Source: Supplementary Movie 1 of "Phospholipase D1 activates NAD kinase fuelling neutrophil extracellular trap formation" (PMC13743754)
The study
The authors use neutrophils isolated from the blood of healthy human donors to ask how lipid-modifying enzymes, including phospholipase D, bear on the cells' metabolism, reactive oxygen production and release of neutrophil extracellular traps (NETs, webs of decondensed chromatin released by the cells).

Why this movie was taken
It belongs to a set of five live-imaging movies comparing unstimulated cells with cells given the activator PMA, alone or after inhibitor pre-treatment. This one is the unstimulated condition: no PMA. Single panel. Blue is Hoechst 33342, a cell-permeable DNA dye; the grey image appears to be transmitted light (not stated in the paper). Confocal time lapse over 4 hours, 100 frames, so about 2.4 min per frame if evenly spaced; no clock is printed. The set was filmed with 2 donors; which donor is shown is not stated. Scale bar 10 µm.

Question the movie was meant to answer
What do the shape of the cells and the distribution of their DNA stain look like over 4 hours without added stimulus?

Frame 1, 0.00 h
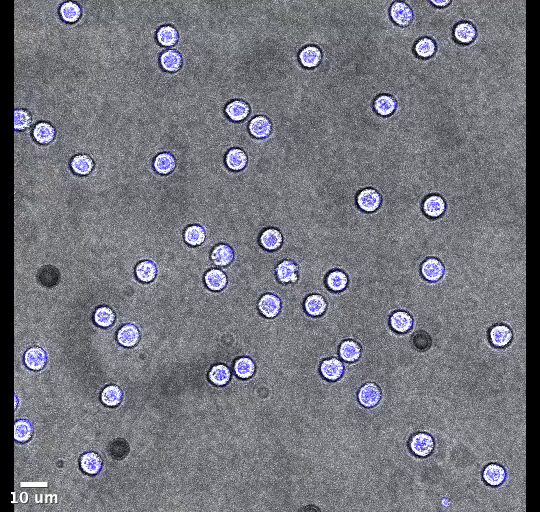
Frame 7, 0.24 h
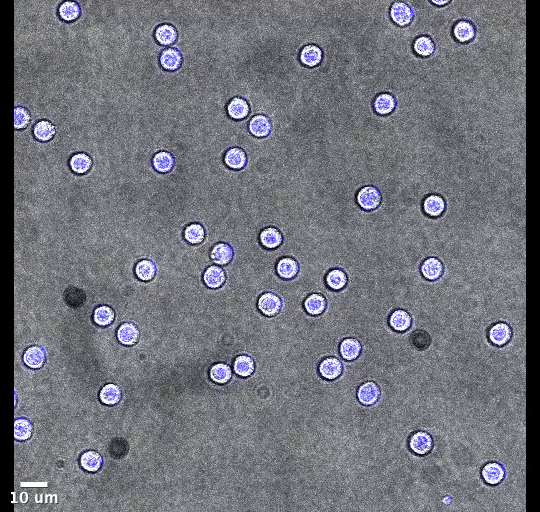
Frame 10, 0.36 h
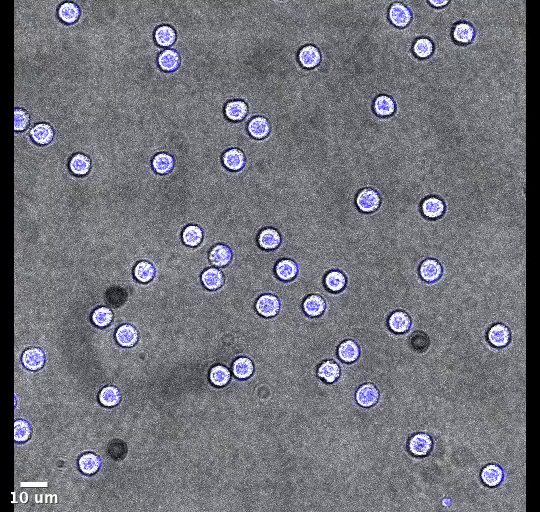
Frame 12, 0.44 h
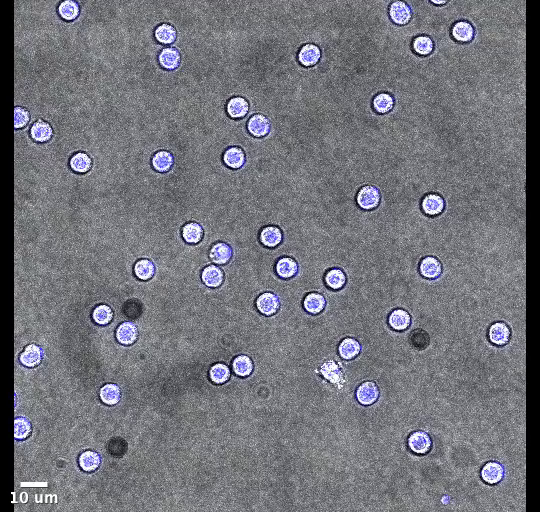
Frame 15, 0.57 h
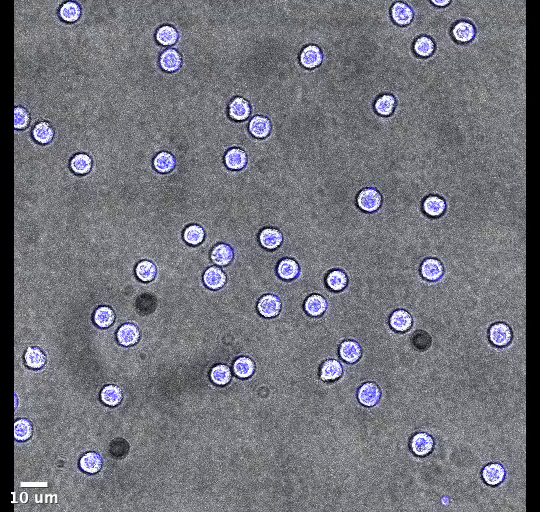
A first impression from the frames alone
Almost every unstimulated neutrophil has one large shape excursion and then stays quiet. Seen (my tally in the summary): about 36 of 42 cells become ragged, contract and round up, each at its own time, and none has a clear second pronounced episode, although the earliest cells were watched for more than two further hours. Independent random firing at this rate would leave more cells untouched and produce many repeats. Inference: each cell may spend a one-time store or state, such as residual priming, a granule or calcium pool, or a finite light-damage threshold, or it may be refractory for hours. The background mentions no such event in unstimulated cells. If general, it is a hidden transition within a control population.

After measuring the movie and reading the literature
Resting neutrophils writhe once, then go still
In one film of unstimulated human neutrophils, 37 of 43 cells each threw out ragged protrusions for about ten minutes at their own time, rounded up, and then stayed much stiller, with no second large burst while filmed.

The decisive tests, an unlit or unstained control and a second unstimulated field, cannot be run on these files. What follows is a firm observation in one field with an untested cause.

Before its event a typical cell is round but wobbles from frame to frame. At a time of its own it becomes ragged, extends protrusions, contracts and rounds up, mostly within 10-19 minutes. Afterwards it is round again and much stiller.

The first reader's count holds for large events. With a strict threshold 34 of 43 cells have exactly one and none has two; three smaller or edge events make 37. Looser thresholds do give extra crossings: at 20, four cells have more than one, all including a crossing near a whole-field disturbance at frame 38 and three of them before the main burst. Smaller earlier shape changes are therefore not excluded; a second large burst afterwards was not seen in any of 30 cells followed at least 75 minutes. Twelve to 52 repeats were expected under the models tried. The other six cells were either still throughout (three) or restless throughout (three).

What is added here is the change of state. Frame-to-frame change fell in 28 of 28 testable cells, and at four fixed times fired cells were quieter than unfired ones, though one group had only three cells. Film ageing therefore does not explain it. Movement, outline change and short-lag texture change all fell; texture over eight frames did not differ, and quieting continued gradually. Most cells slowly shrank (18 of 21), with displayed Hoechst signal unchanged.

The chance of firing rises about sevenfold without spatial order. That suits accumulating stress, from light and dye or from age outside the body, but the film cannot separate these, because dose and time rise together. Whether still cells are dead, exhausted or quiescent is unknown. NETs, the known outcome of UVA and blue light, were not seen, which counts against simple light-induced NET formation. Apoptosis, refractoriness after priming and attachment remain possible.

The other movies contain PMA and cannot test it. Six persistently round cells in them showed no burst: spent cells, perhaps, or cells that never fire.

The paper uses the movie as a no-NET control; the matching Supplementary Fig. 2 shows fixed nuclei only. My searches found no report of this order of events. Filming with transmitted light alone, with and without Hoechst and at different frame intervals, would decide between damage and biology.

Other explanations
1. Physiological one-shot: residual priming discharged as one attempted spreading, then long refractoriness or quiescence. About 25%. For: the burst looks like the ragged PMA-treated cells; cells look intact. Against: stiller than before the event; hazard rises rather than fades.
2. Apoptosis with a short blebbing phase. About 15%. For: bright bleb-like protrusions, slow shrinkage. Against: nearly all cells in 4 h, no rise in Hoechst signal, nuclei still lobed or textured in averages; fixed unstimulated cells at 4 h have lobed nuclei.
3. Attachment: the burst is the moment a loose cell grips the glass. About 10%. For: centroid step drops threefold, radius hardly changes. Against: outline fluctuation also drops and the cell is not flattened.
4. Chance lack of repeats: under 1% (0 seen; 12-52 expected).
5. Drift, focus, compression or the f38 disturbance as the cause of the main bursts: under 1%; neighbours are unaffected in the same frames. The f38 disturbance does explain or contaminate several smaller crossings, and I cannot exclude that it helped trigger events starting near f38.

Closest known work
Nearest opened: PMC6823194 (passages). Same: human neutrophils, Hoechst live imaging, dose-dependent light response. Differs: outcome is chromatin decondensation and NETs; the passages read describe no single transient burst followed by stillness.
Also opened: PMC5470826 (passages). Same: single round human neutrophils can polarise and round up again; spontaneous depriming takes 30-120 min. Differs: evoked by stretch or agonist; no one-per-cell rule or lasting loss of movement in the passages read.
Abstracts only: PMC11567556, PMC12738901 (phototoxicity in other cells), PMC5529471 (live NET quantification).
What is left as new: the order restless -> one large burst -> still in unstimulated cells, measured cell by cell. Searches cover titles and abstracts of open papers only, so prior description in older or closed literature is possible.

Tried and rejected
Chance (constant-rate and random assignment) rejected, checks. Global quieting with time rejected by same-time fired versus unfired comparison, a check. Spatial wave not found, a check. Low-threshold extra crossings: those viewed are a moving neighbour, the f38 disturbance or mild wobble; not all were viewed, and smaller pre-event changes in cells 11, 14 and 35 remain. First Weibull fit did not converge and was redone. Stillness in other movies not comparable because of background, a check. A sharp two-level switch is not claimed: quieting continues for over an hour and lag-8 texture did not change.

